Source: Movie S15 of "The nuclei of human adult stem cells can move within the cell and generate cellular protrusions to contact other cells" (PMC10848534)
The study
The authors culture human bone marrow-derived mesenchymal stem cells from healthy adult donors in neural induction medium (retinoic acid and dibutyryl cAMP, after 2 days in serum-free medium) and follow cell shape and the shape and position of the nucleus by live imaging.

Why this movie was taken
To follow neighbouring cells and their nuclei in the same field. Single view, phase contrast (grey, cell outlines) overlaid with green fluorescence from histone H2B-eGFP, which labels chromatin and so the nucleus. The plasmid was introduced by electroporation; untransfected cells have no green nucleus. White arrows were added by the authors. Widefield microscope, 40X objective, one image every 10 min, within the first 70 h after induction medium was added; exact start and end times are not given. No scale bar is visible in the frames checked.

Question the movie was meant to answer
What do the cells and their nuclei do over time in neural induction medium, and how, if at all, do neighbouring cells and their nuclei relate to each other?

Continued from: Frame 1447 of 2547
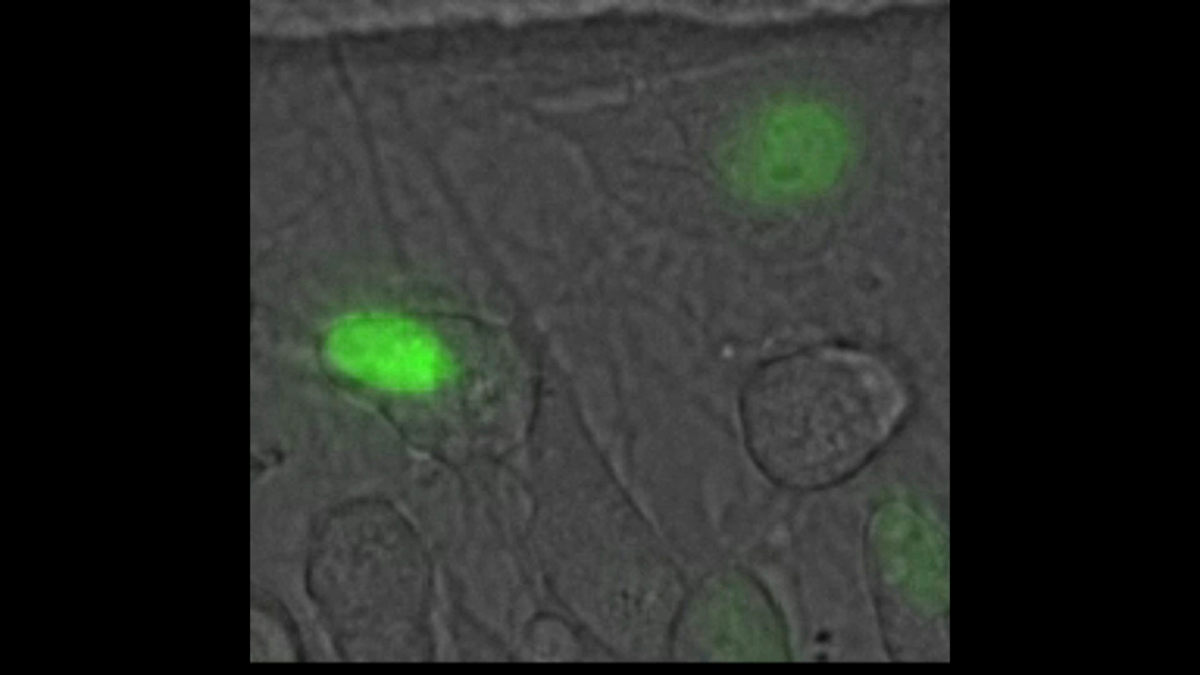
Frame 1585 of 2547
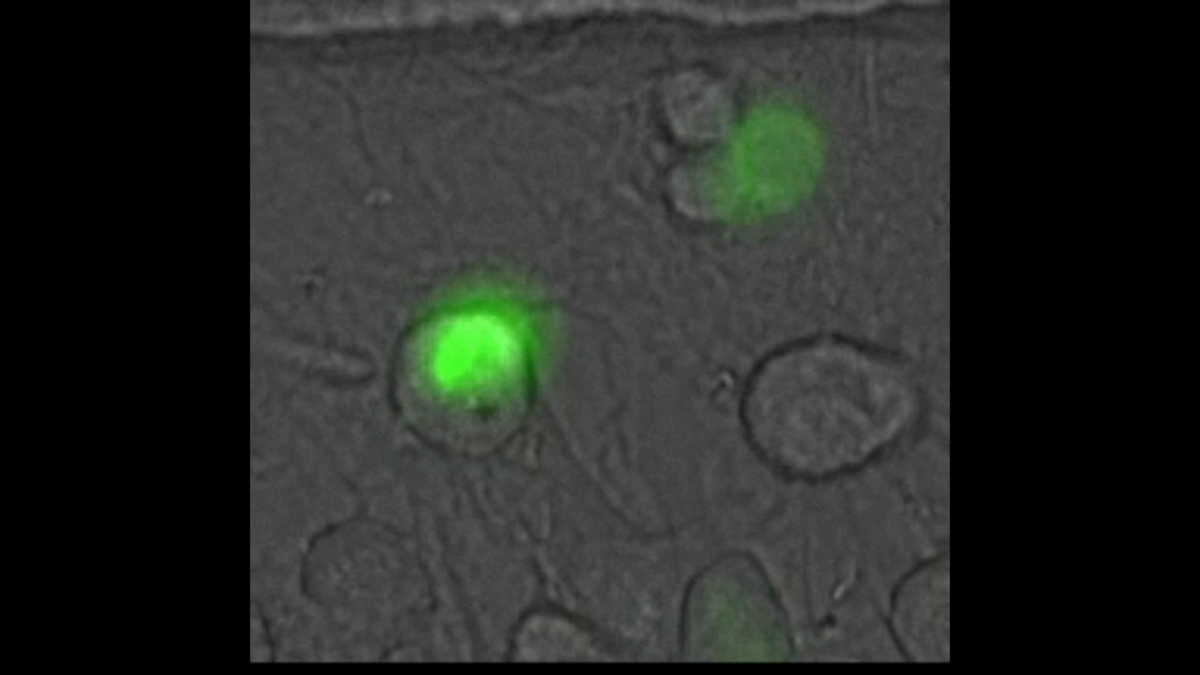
The bright cell contracts from an angular body into a compact sphere, so the parking of its nucleus at one pole was temporary. The nucleus stays oval while the border rounds, then abruptly shortens, passes through the middle of the cell and ends against the side facing its arrowed neighbour. Cortical tension probably drives this, with the nucleus tipping or thickening; no chromosomes appear. A blunt process is left behind the cell, possibly a detached trailing extension.

The neighbour puts out first one, then two rounded, H2B-eGFP-free lobes toward the bright cell. They look like blebs, suggesting that it too is contracting. The internuclear distance falls by about a quarter, mostly through the bright nucleus's movement, but no contact shows, so attraction remains unproven.

The unlabelled cell below the neighbour's nucleus passes a bulge once right around its perimeter, always in the same direction, in roughly three hours. This could be a travelling bleb, or its unlabelled nucleus may be circling under the membrane: in earlier work on these induced cells, moving nuclei raised transient protrusions (PMC9712539). At the field edge, a dark border persists without visible nuclear signal, favouring a cell outline over a nuclear edge.

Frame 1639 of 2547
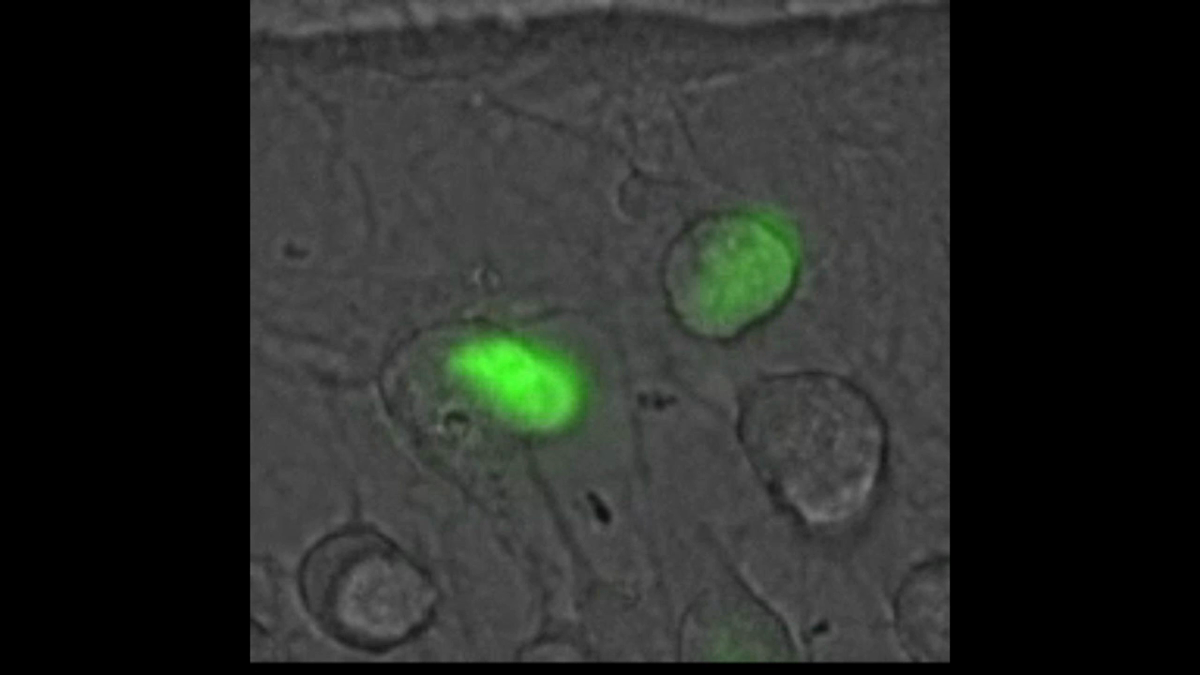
The arrowed neighbour now contracts and moves its nucleus, while the bright cell loosens. The neighbour's two lobes narrow as a thin-walled bulge swells on another side. Its nucleus then abruptly shifts that way by about its own length, appearing smaller and more textured in a compact round body. The lobes fade to thin remnants, so they did not lead this move. Cortical contraction probably pushed cytoplasm and nucleus into the new bulge, where the cortex had weakened.

The bright cell's sphere opens into a wider granular body, making its rounding temporary again. Its nucleus elongates against the border, then swings by roughly 70 degrees, probably by uneven cytoskeletal pulling. The internuclear distance falls by about another quarter, this time mostly through the neighbour, but no contact shows; independent contractions could explain it.

The adjacent unlabelled cell's bulge keeps travelling along its perimeter. Another unlabelled cell abruptly reveals a nucleus-like disc that shifts off-centre, further supporting rounded, untransfected cells.

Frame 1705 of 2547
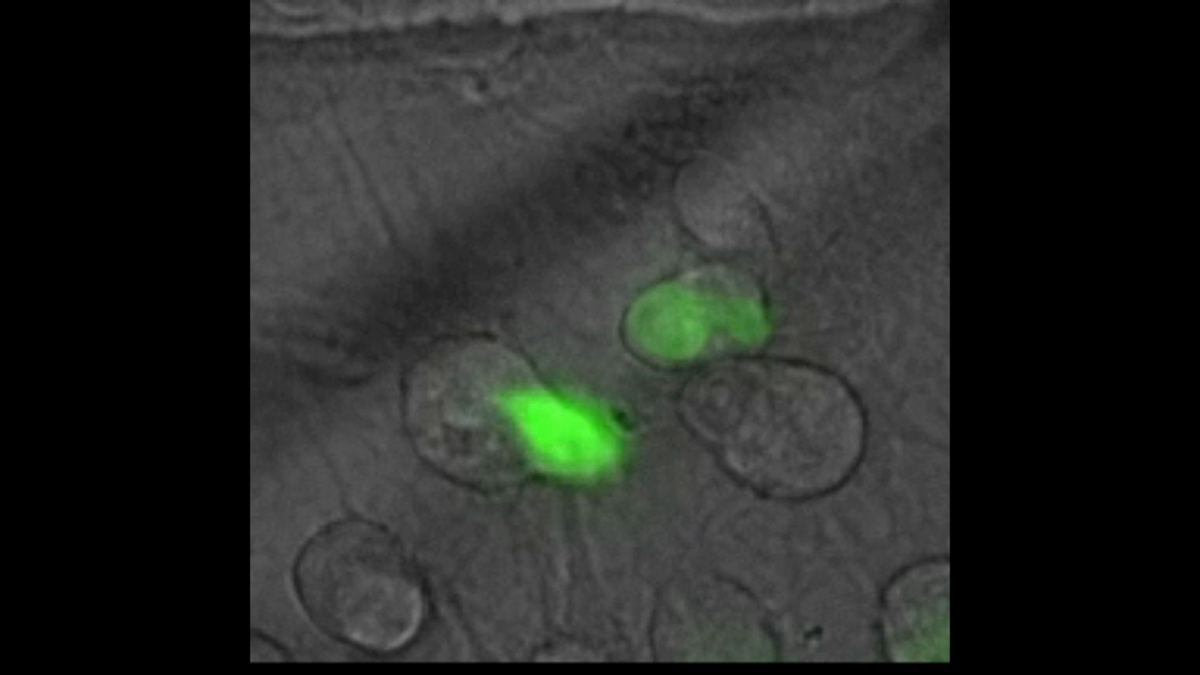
The arrowed neighbour moves closer to the bright cell as its own nucleus becomes two-lobed. A waist appears early and persists: the rounder lobe faces the bright cell, a dimmer lobe trails, and granular cytoplasm fills the dent between them. The lobes stay joined and no mitotic chromosomes appear, so uneven cytoskeletal pressing or pulling is more likely than division, although folding could look similar.

The bright nucleus swings steeper, then partly back, and ends tapered, protruding from a cytoplasmic body that has rounded up again. Cortical contraction has probably squeezed it into a side bulge whose membrane is too faint to trace. The internuclear distance falls by nearly a third, mostly through the neighbour, but this still does not prove attraction.

The adjacent unlabelled cell rounds, then pushes a lobe against the neighbour's underside; the waist came first, so that contact did not cause it. In a distant unlabelled cell, the nucleus-like disc shifts back and forth along the border, so nuclei also move in cells without close neighbours.

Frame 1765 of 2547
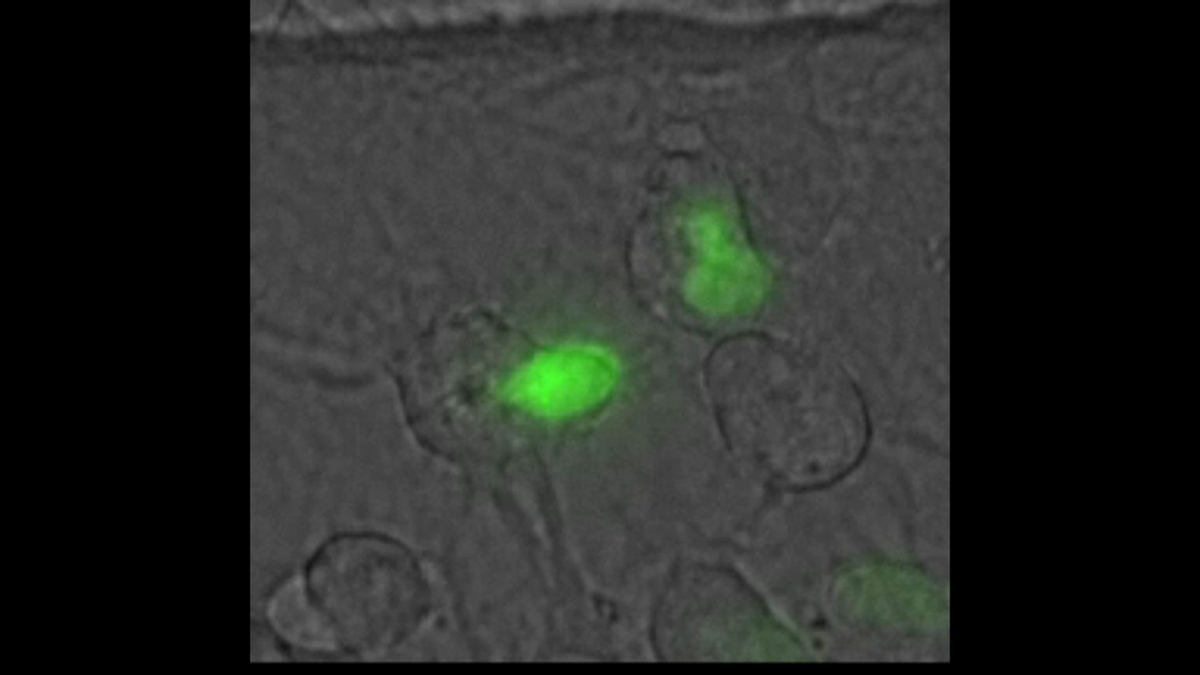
The arrowed neighbours come closer than at any earlier point, then draw apart without joining. The bright nucleus first turns slightly away, then jumps by about 40 degrees between consecutive images and tilts further, turning its blunt end toward the neighbour while its tapered end stays in the granular cytoplasm. That fits a nucleus pivoting about a tether, perhaps microtubules and motors, though cortical pushing could do the same. A faint membrane can be followed under the nucleus, supporting the side bulge I inferred. The cell body then loosens and becomes angular; as H2B-eGFP dims, curved ridges appear, probably envelope folds.

The neighbour meanwhile carries a rounded, thin-walled bulge without H2B-eGFP on its side away from the bright cell. The edge between bulge and body fades, the cell lengthens that way and its nucleus retreats, as if cytoplasm and then nucleus were flowing into a bleb; this could explain the parting without any repulsion. The nucleus keeps its larger lobe facing the bright cell while its waist tightens to a neck and the trailing lobe shrinks to a knob. Uneven squeezing remains likelier than division, because the lobes stay joined and the knob later broadens. The internuclear gap ends slightly wider than at the start, so the brief approach does not establish lasting attraction.

The adjacent unlabelled cell withdraws its lobe and rounds up, later becoming oval with a thin tail.

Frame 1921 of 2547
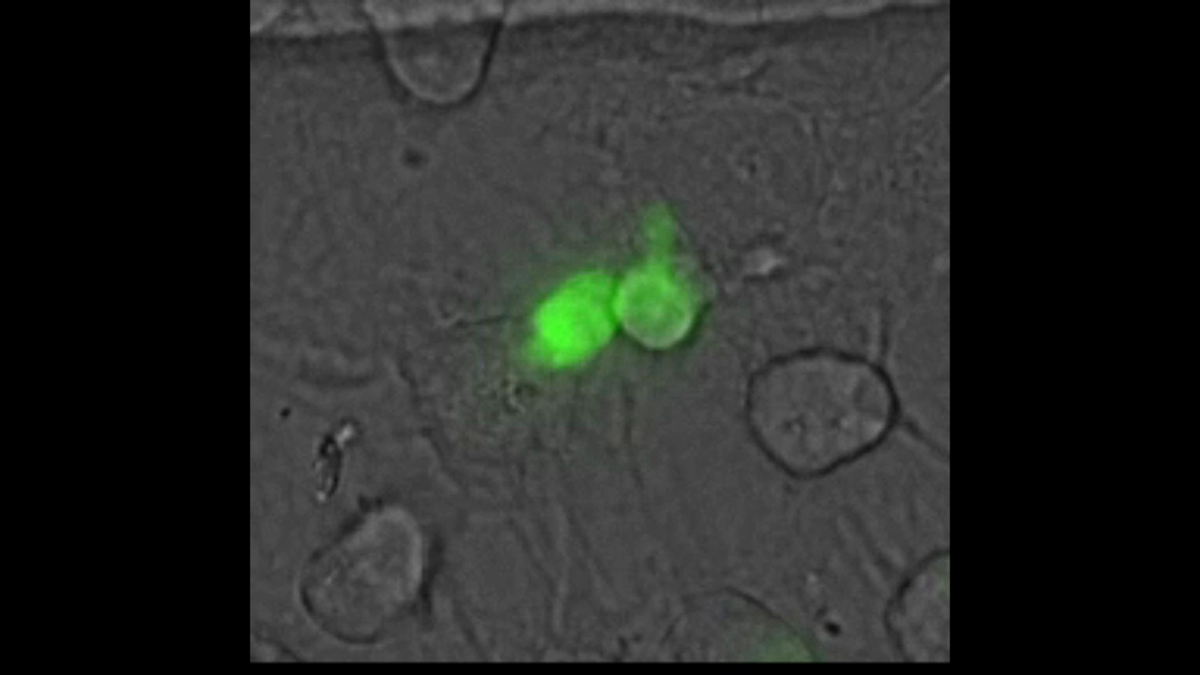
The arrowed neighbour swings its two-lobed nucleus around and brings it against the bright cell's nucleus. Its larger lobe first sweeps past the bright cell and then away, turning by roughly 120 degrees with the small lobe trailing, before an abrupt reversal carries it back. The neighbour makes most of the final move, though the bright nucleus shifts and tilts too. Their outlines now abut, separated by a thin seam, so the earlier closest approach has been surpassed. H2B-eGFP marks no membranes, so contact through both cell borders, slight overlap and close apposition look alike; nothing shows fusion.

The connected lobes and persistent neck still argue against division. Probably a rotating bulge of weakened cortex carries the large lobe while the neck passes through a constriction. The wandering path looks more like exploration or unstable blebbing than steady attraction.

The bright cell's angular body spreads into faint, hard-to-trace cytoplasm. The adjacent unlabelled cell moves away and becomes angular with thin processes, so it is not holding the pair together.

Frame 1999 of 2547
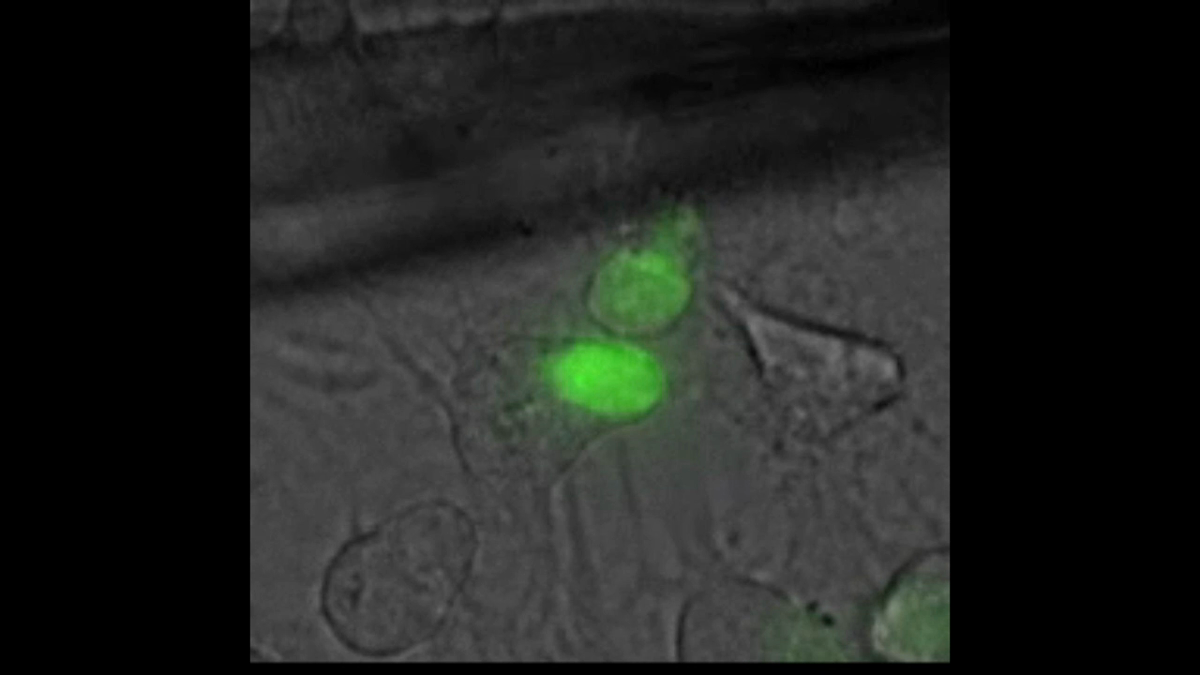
The arrowed neighbours' nuclei stay close and roll around each other rather than simply parting. After a brief gap they abut again; the neighbour's large lobe then moves from beside the bright nucleus to above it, an arc of about 50 degrees, while the bright nucleus turns by about 50 degrees the opposite way. Friction or adhesion between apposed cells could couple these turns, but independent cytoskeletal torque remains possible. A thin gap reopens by the end, after less than two hours of close apposition in all, so contact is neither fusion nor a stable bond.

The neighbour's neck persists while its small lobe swings toward the bright nucleus and back; its large lobe broadens, probably as squeezing eases. The bright cell's granular cytoplasm rounds into a bulb, then spreads and becomes angular again.

The adjacent unlabelled cell abruptly becomes triangular, its point touching or overlapping the neighbour's edge. That tip stays put as the nucleus moves off, so it does not appear to be towing the nucleus. Another unlabelled cell rounds up, then relaxes into an oval, so contraction cycles do not require such pairing.

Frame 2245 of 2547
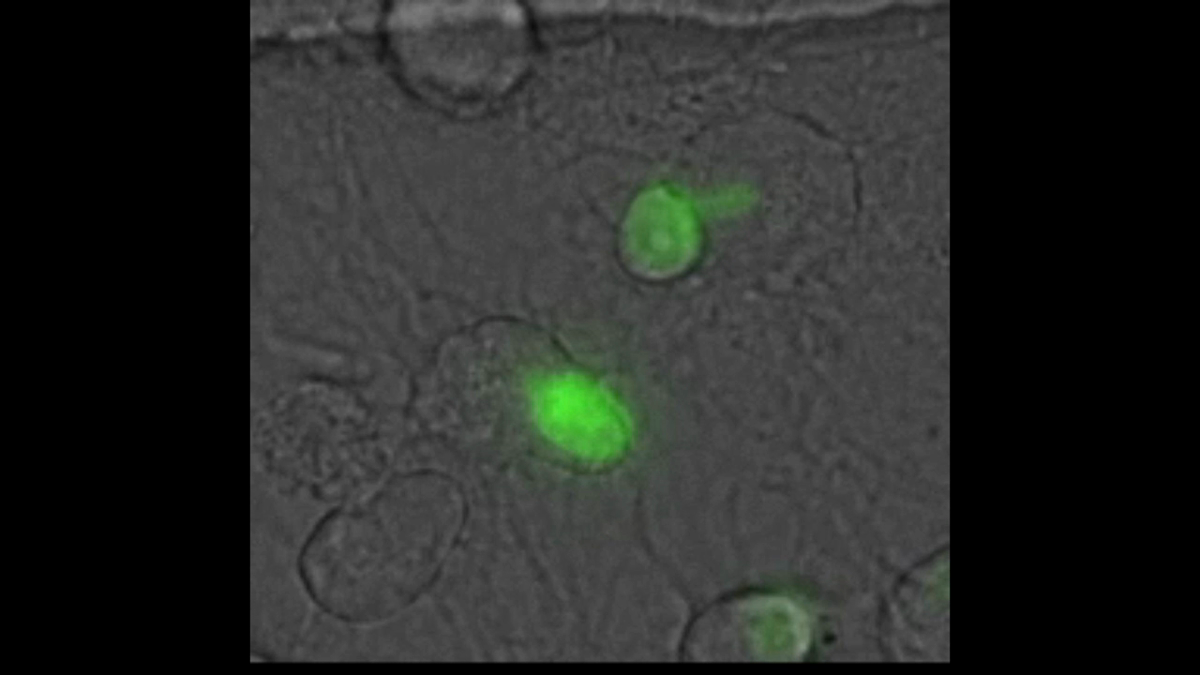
The arrowed neighbours separate again, supporting transient contact rather than fusion or lasting attachment. Their internuclear distance roughly doubles overall, but unevenly: the nuclei part, move partly back together, then part further, with both contributing.

The neighbour's small lobe draws out into a narrow, blunt tail, while its large lobe stays round and close to the dark border. The tail pivots but keeps pointing into granular cytoplasm within a faint curved outline. Probably the large lobe occupies a bulge while the tail passes through a constriction or is held by microtubules or actin. H2B-eGFP continuity argues against division, and the tail outlasts contact with the bright cell.

The bright cell contracts into a bulb with its nucleus at one pole, then relaxes and spreads. Its nucleus rocks back and forth and ends tilted away from the neighbour, with its granular cytoplasm still on one side.

The triangular unlabelled cell tightens until a thin strand links it to the neighbour, then vanishes between consecutive images while a blurred, refractile body passes over the neighbour, so it probably detached and floated off. A granular round cell then appears beside the bright cell, perhaps having settled there. The tail persists throughout, so the triangular cell was not maintaining it. An unlabelled cell at the far edge also alternates between round and angular, further showing that such cycling needs no nuclear pairing.

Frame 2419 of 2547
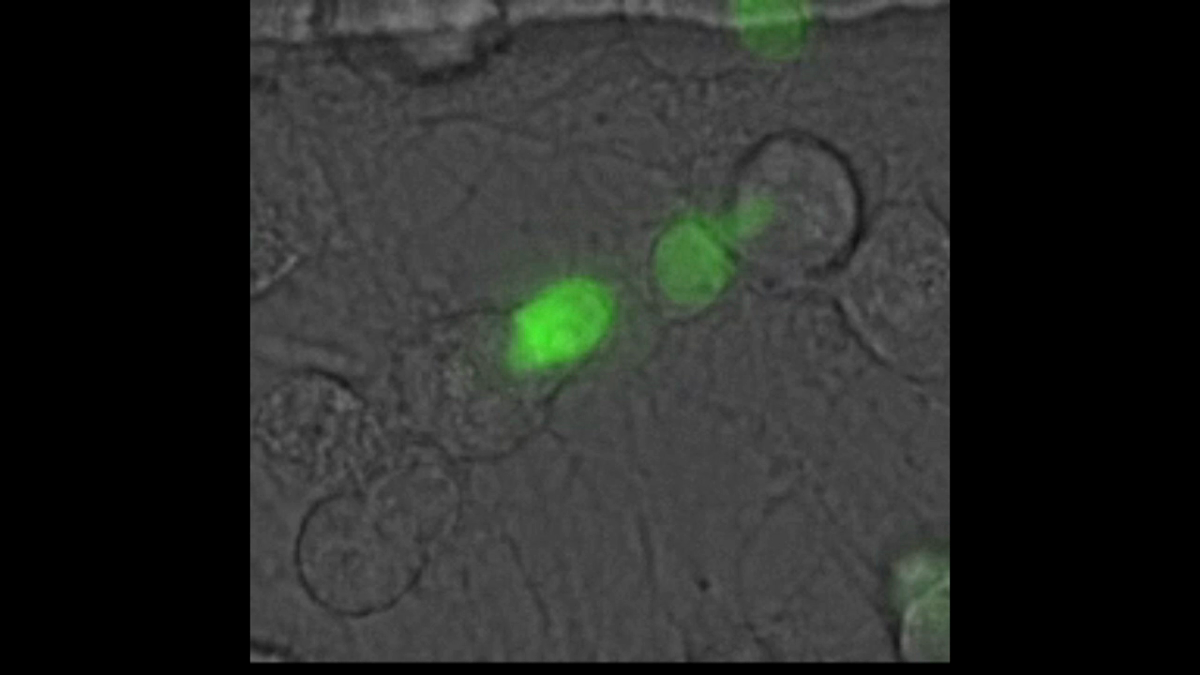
The arrowed neighbours turn their nuclei toward each other and come close again, without joining. The bright nucleus does most of the work. It swings by roughly 70 degrees, nearly all in the first third of the interval, with its tapered end held near the granular cytoplasm while its blunt end sweeps toward the neighbour. That strengthens the tethered-pivot idea, perhaps through centrosomal microtubules, though cortical pushing remains possible. Internuclear distance falls by about a third, then partly recovers as the bright nucleus slips back, so the approach again does not last.

The neighbour's tail tilts but stays rooted in granular cytoplasm. Late on, that cytoplasm contracts into a dark-bordered sphere enclosing the tail, with the large lobe left outside. This supports the nucleus spanning a constriction between cell body and bulge, and not dividing. Both nuclei now lead toward the gap with their cell bodies behind. Induced marrow stem cells have been reported to carry the nucleus, and the largest lobe of a lobed nucleus, at the front when they migrate (PMC9712539), but neither cell clearly advances here and one such arrangement may be chance.

An unlabelled cell near the bright cell pinches from a bean shape into a body and a lobe, and another has come up beside the neighbour's body, so shape changes and encounters are not restricted to the pair.

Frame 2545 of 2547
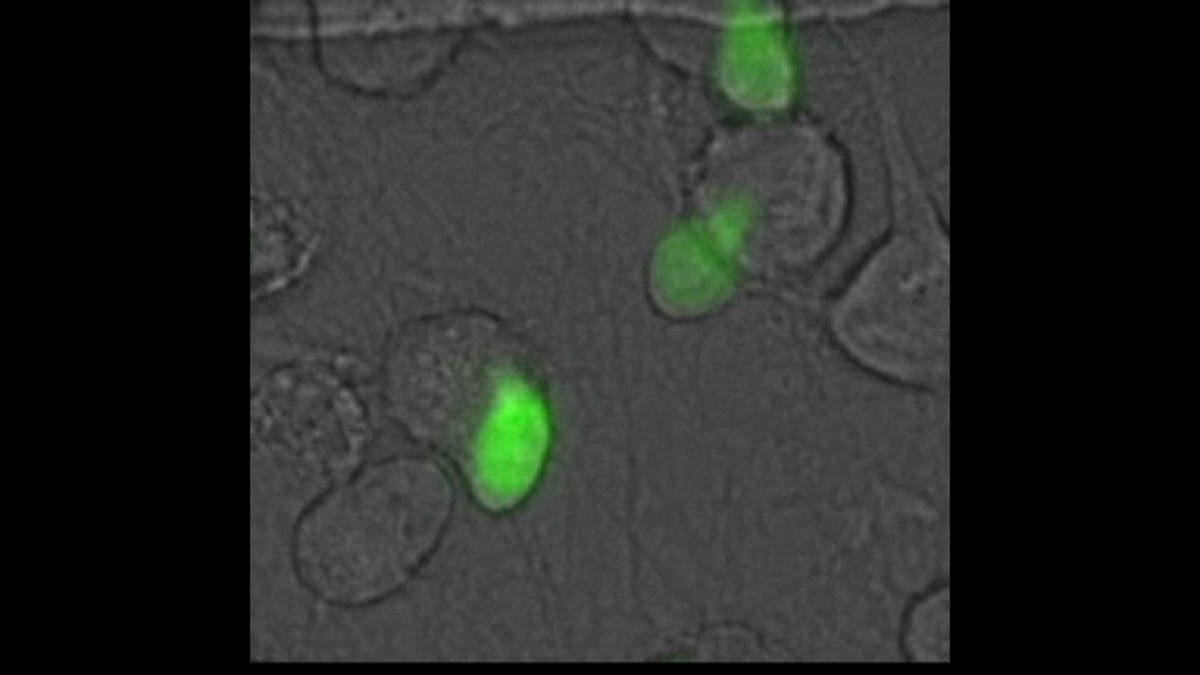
The bright cell swings its nucleus away from its arrowed neighbour, ending this approach as well. The turn starts slowly, then continues steadily through roughly 140 degrees. The tapered end shifts by less than half a nuclear length against the granular cytoplasm while the blunt end sweeps round by about two lengths, the clearest support yet for a pivot near the tapered end. A tether, perhaps at the centrosome, would explain it, though a travelling cortical bulge could carry the blunt end similarly. As the cell body rounds up, the nucleus narrows. Internuclear distance grows by about 70%, almost entirely through the bright nucleus.

The neighbour's large lobe hardly moves and its tail persists, while its cell body loosens and rounds up again. A third labelled nucleus stretches toward that body and ends beside it. The adjacent unlabelled cell becomes oval beside the bright nucleus, and another becomes teardrop-shaped with a long, thin process, which could be neurite-like or a retraction fibre.

Overall, contraction, nuclear pivoting and transient encounters recur, but lasting attraction, fusion or division is not shown.

